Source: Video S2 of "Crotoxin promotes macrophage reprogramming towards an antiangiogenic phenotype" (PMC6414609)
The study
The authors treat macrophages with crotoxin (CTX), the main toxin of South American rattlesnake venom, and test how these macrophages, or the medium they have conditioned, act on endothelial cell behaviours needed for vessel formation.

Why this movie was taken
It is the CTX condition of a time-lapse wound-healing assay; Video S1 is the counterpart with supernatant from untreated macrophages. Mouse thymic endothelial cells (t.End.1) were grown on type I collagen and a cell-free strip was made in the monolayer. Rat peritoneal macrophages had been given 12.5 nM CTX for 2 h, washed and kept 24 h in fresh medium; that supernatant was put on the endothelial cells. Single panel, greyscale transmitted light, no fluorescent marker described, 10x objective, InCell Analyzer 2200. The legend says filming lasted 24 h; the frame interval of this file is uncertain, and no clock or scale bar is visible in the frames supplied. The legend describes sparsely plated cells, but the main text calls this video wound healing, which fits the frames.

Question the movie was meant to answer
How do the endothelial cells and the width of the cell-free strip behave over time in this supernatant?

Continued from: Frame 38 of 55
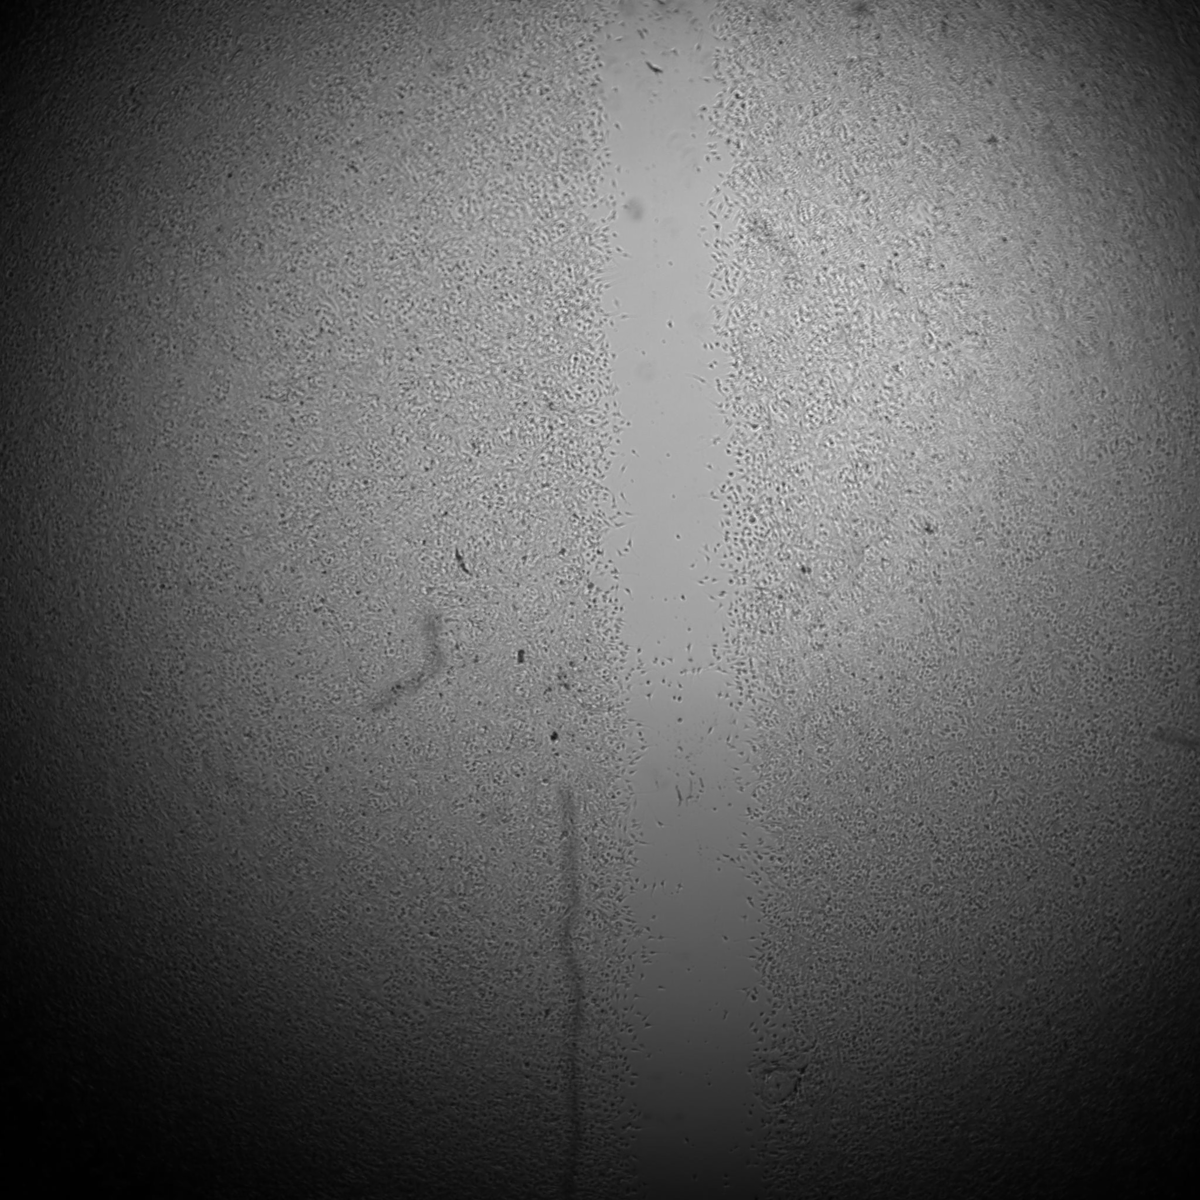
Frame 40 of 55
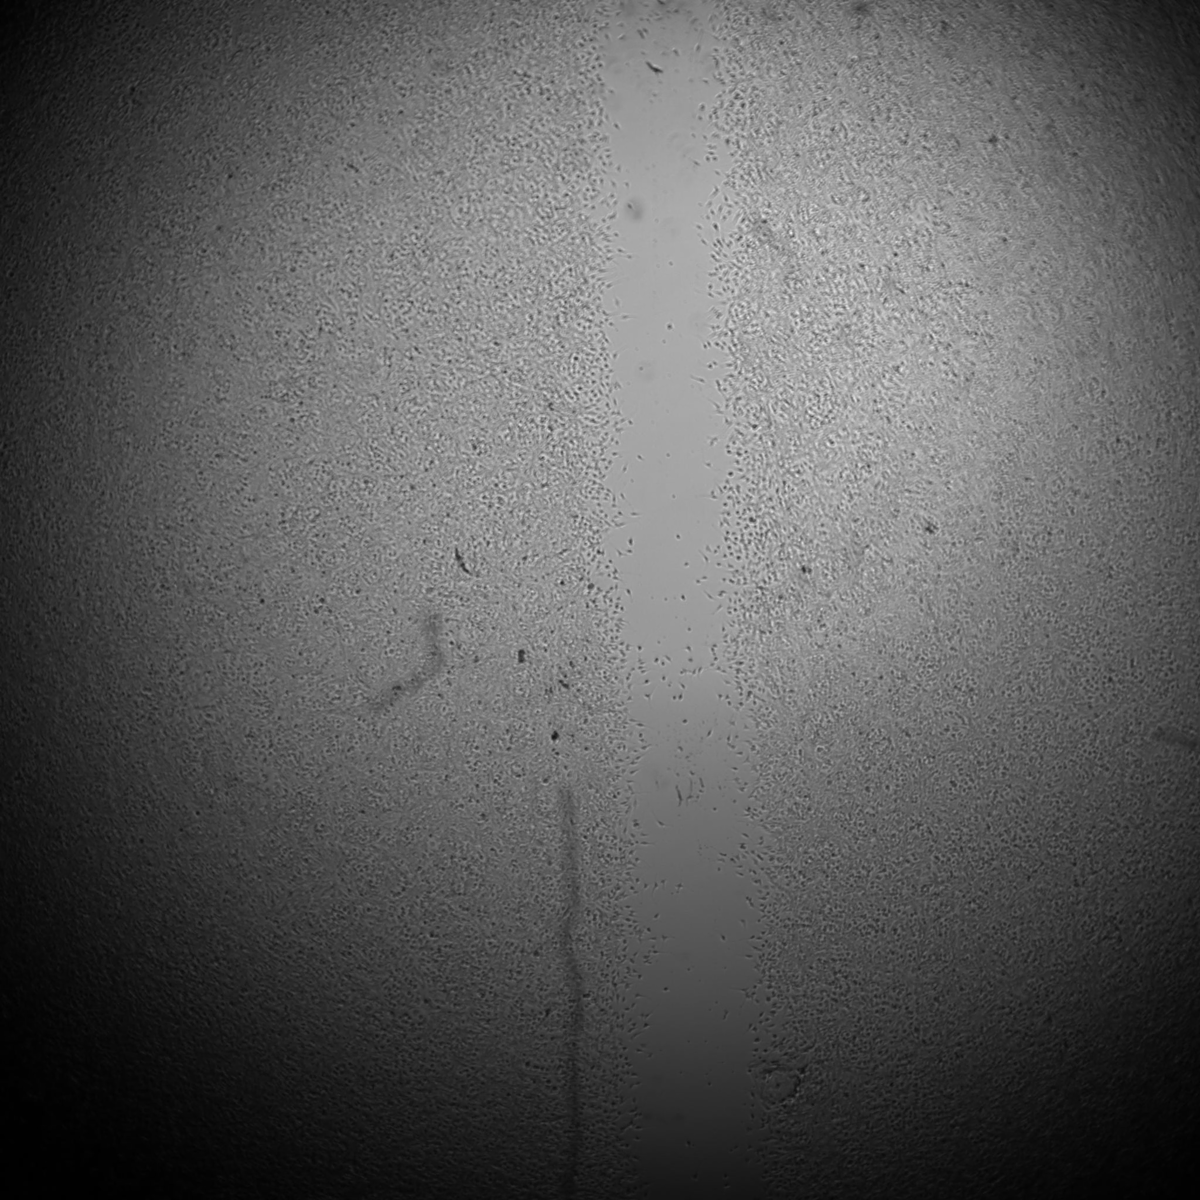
An endothelial cell at the fringe appears to be entering mitosis. A spindle-shaped cell already out on bare collagen, with long processes toward both ends, has drawn these in and rounded into a compact, dark body at nearly the same place. In adherent cells such rounding usually means that adhesions are being dismantled and cortical actomyosin is stiffening before division; simple retraction cannot yet be excluded.

The sheet gains only slightly, about 1–2% of the strip's starting width, and rows several cells behind the edge do not shift. Fringe cells elsewhere remain active. The slender cell leading one margin moves about another cell spacing into the strip, so a stretched cell can follow its extension with its body, while others change tilt or length and keep slender outlines at both borders.

Most isolated bodies in the strip stay put. Crawling together with possible entry into division argues against general paralysis or death of the edge cells, but does not show whether macrophage products are restraining them.

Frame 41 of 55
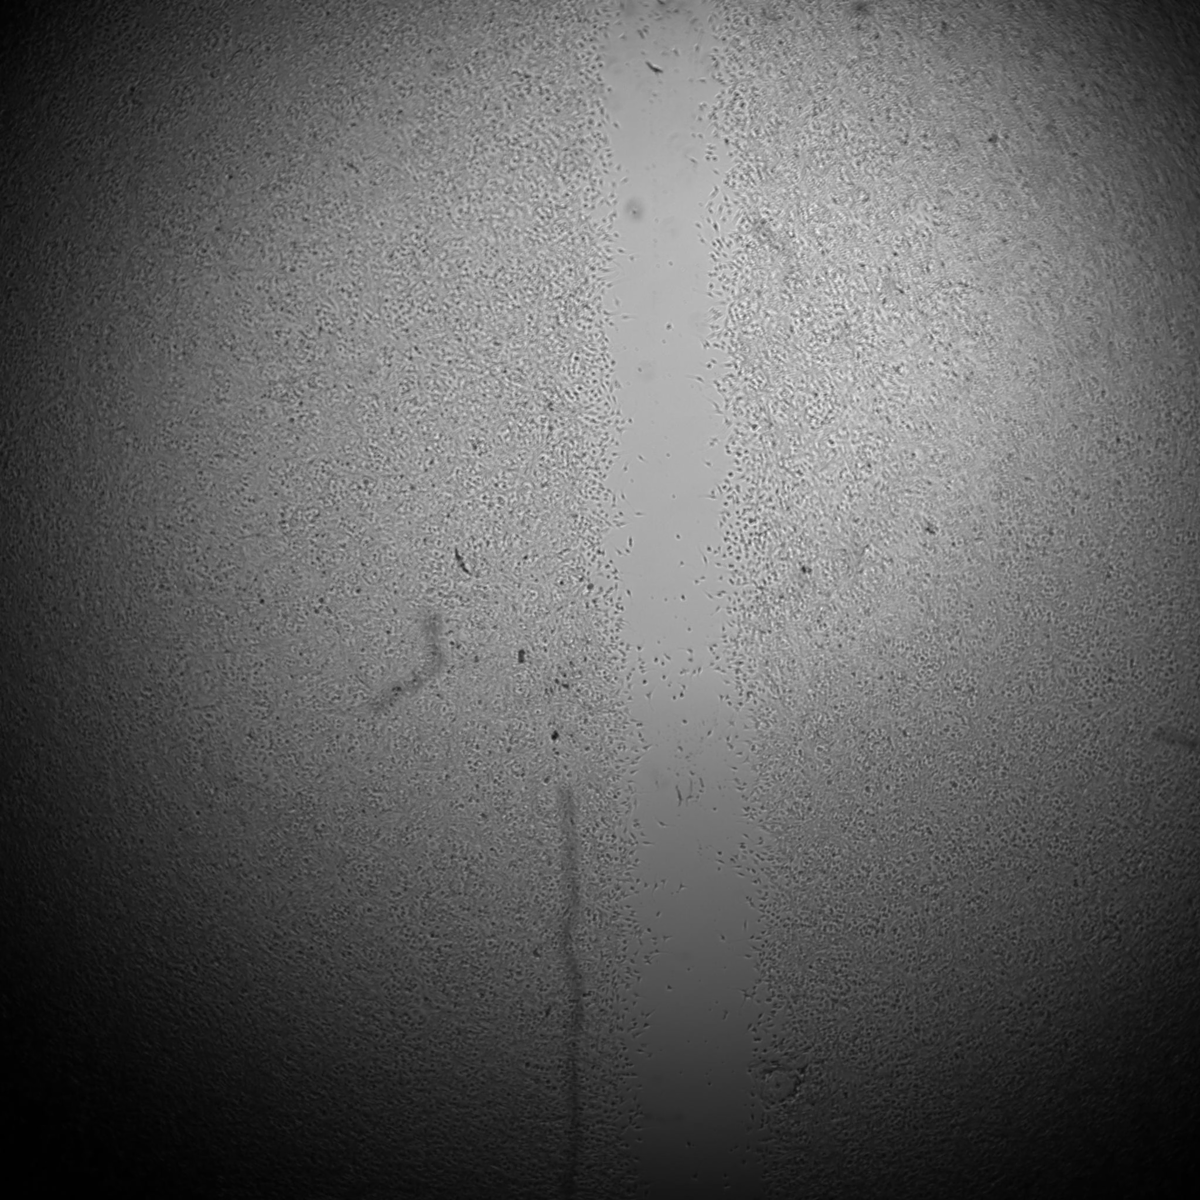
The rounded endothelial cell at the fringe is now elongating, as a dividing cell does when it passes from chromosome separation into cytokinesis. It is still dark and compact in width but has stretched along one axis and begins to look like two lobes in line, which makes division much more likely than a retraction.

The sheet as a whole makes no clear advance in this single step: the strip narrows by at most about 1%, and rows behind the edge do not shift. Other fringe cells are remodelling individually, some slender, some more compact at nearly the same position. With lengthening, shortening and division occurring side by side, the cells appear out of phase, which fits weak mechanical coordination along the edge. The slender cell leading one margin and a detached cell in the strip both remain well ahead of the sheet.

Most isolated bodies in the strip stay put. The step shows that fringe cells can probably proliferate in this supernatant as well as crawl, but adds no evidence for or against restraint by macrophage products.

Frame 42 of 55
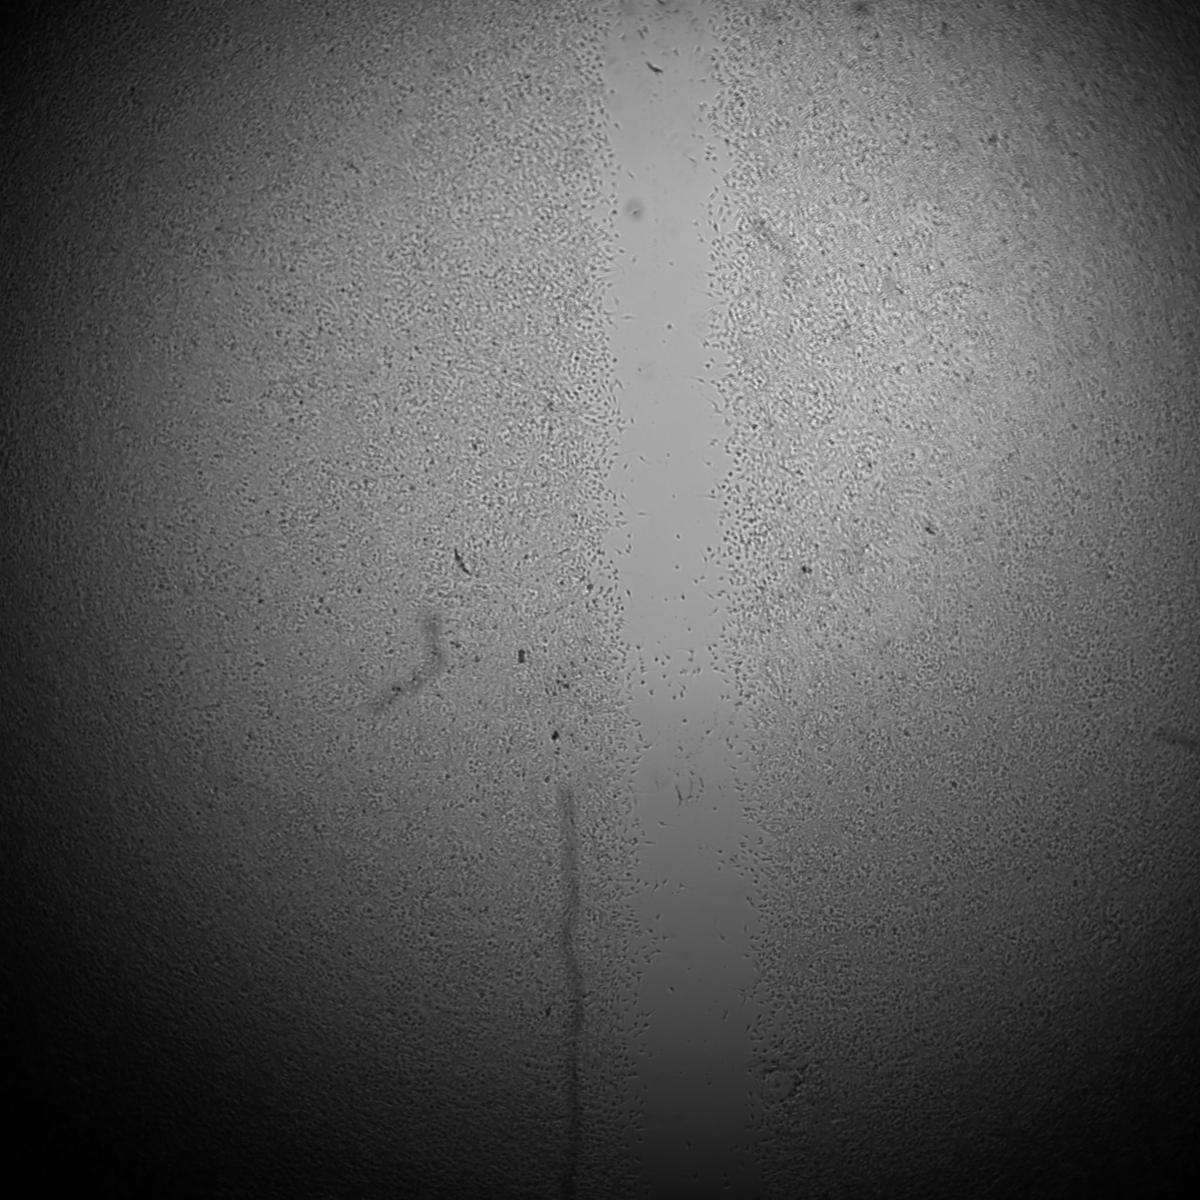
The dividing endothelial cell at the fringe has split into two. Where there was one elongated dark body there are now two small, compact cells separated by a clear space, lying in line on the bare collagen. From the rounded cell to two bodies took only about three frames, a sequence that fits mitosis and cytokinesis and that turning or focus would not produce. Division therefore adds cells at the front itself, so not all of the closure is migration.

The sheet as a whole makes no measurable advance in this step. On one border, a few slender cells already out on bare collagen sit a small fraction of a cell length farther into the strip, while on the other a few thin extensions look longer as the cell bodies behind them hardly move. Most isolated bodies near the middle stay put, so field drift is an unlikely explanation.

Probably some cells are pulling their bodies along established adhesions while others are still extending. Rows several cells deeper do not shift, and the effect of the macrophage supernatant remains undecided.

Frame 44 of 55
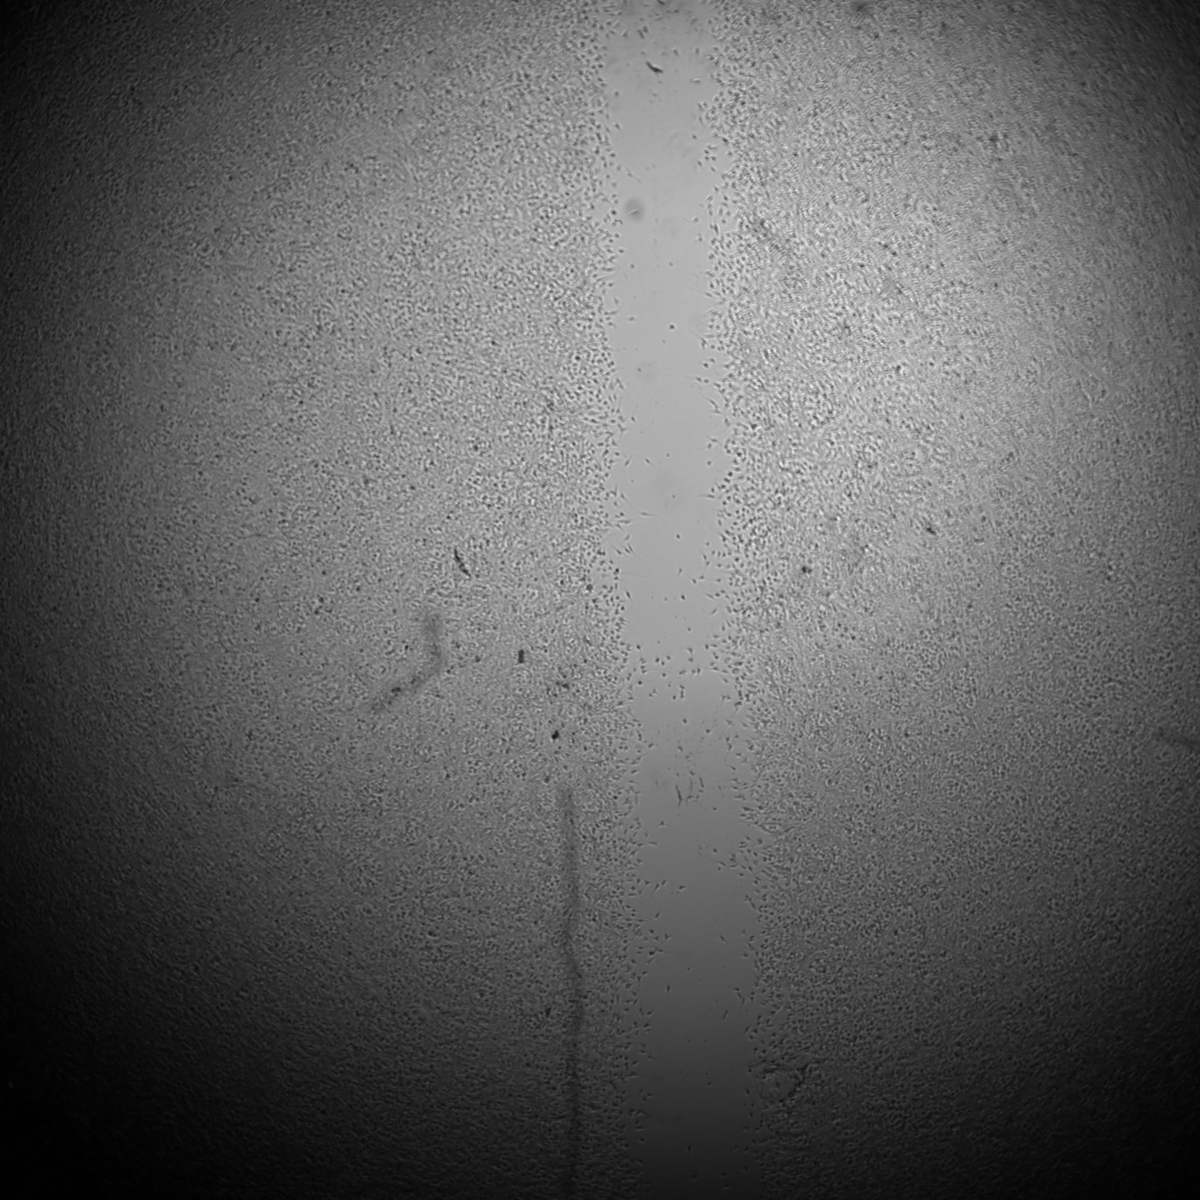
The two new endothelial cells at the fringe are re-spreading. Both daughters have turned from compact bodies into slender spindles on the bare collagen, one drawing out a fine process into the strip, so they have probably rebuilt adhesions and protrusions within a few frames of dividing.

The sheet gains very little as a whole, about 1% of the strip's starting width, but the loose edge cells keep taking small, unsynchronised steps. The slender cell leading one margin again sits farther into the strip, by about one compact-cell spacing, while neighbours mainly change tilt or length. These shifts vary from cell to cell, so uniform field drift would not explain them.

Probably individual cells complete a cycle of extension, contraction and rear release at different times, so the steps add up to the slow creep only over many frames. Rows several cells deeper do not shift, so forward cells are not visibly pulling the sheet along. Most bodies deep in the strip stay nearly in place. Edge motility and division both persist this late, with the strip still wide open; any restraint by macrophage products is not shown by these frames.

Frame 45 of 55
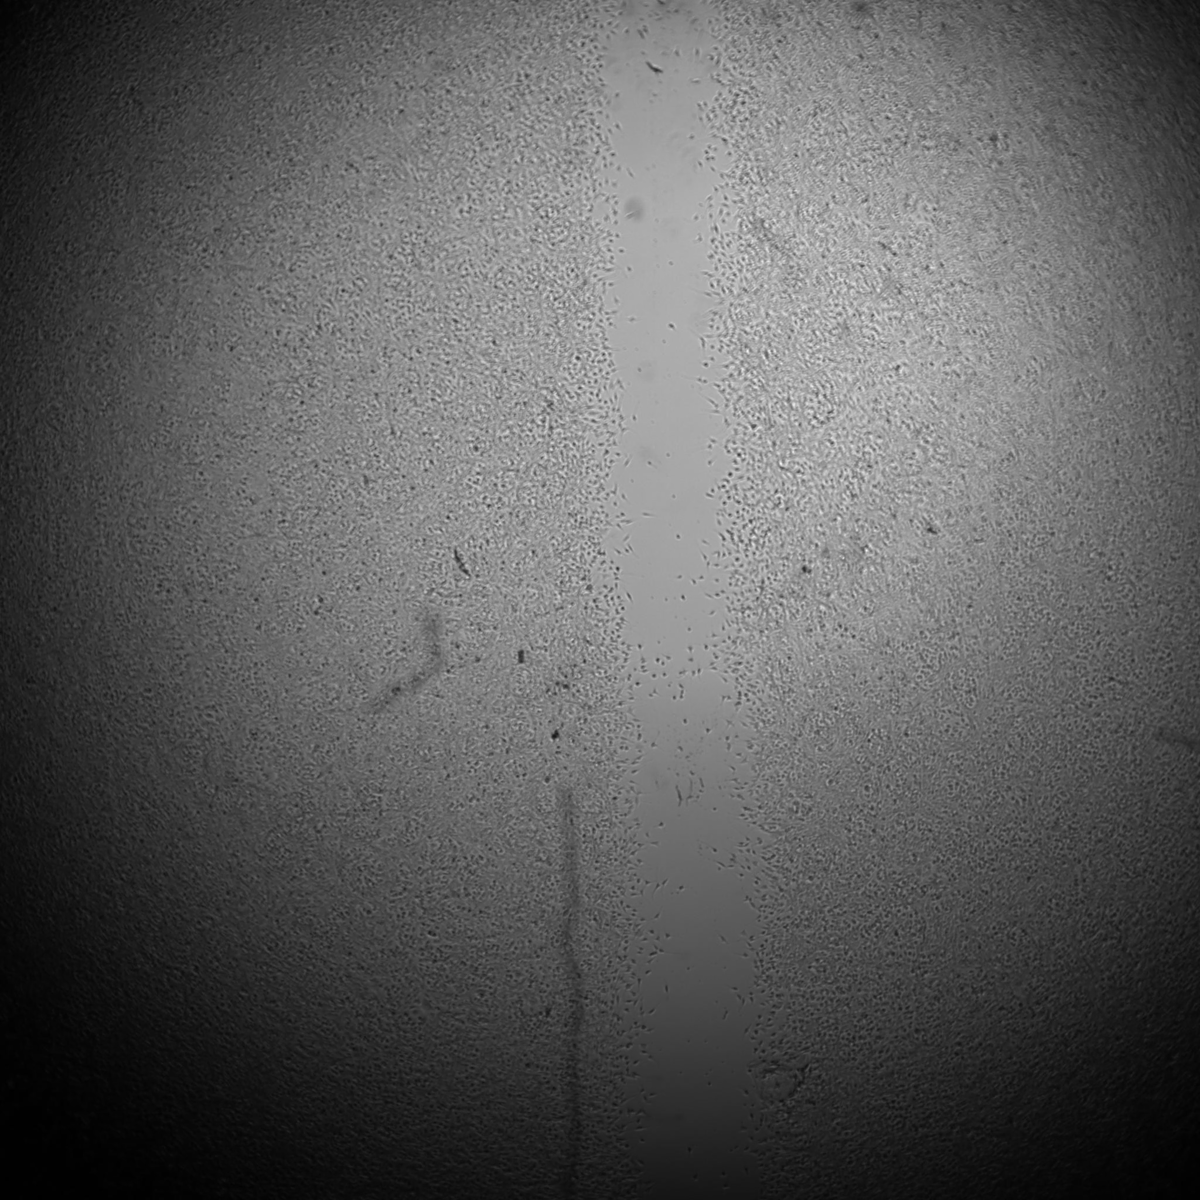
The endothelial sheet makes no measurable advance in this single step, although a few individual cells keep moving. Both margins keep their outline, the strip stays equally wide within the edge roughness, and the rows behind show no shift toward the bare collagen.

Most of the foremost cells stay nearly where they were. Two exceptions show that the pause is not general: the slender cell leading one margin edges slightly farther in, and the detached cell nearer the other margin turns and shifts by about a cell spacing, but along the strip, so it adds nothing to closure. One compact body in the middle of the strip looks more drawn out without moving; it may be a living, attached cell extending a process, but turning or focus could look the same. Probably protrusion and retraction nearly cancel in most cells over one interval, while the moving ones are not all directed across the gap.

This single step is too brief to show that migration has stopped, and it adds nothing about restraint by macrophage products.

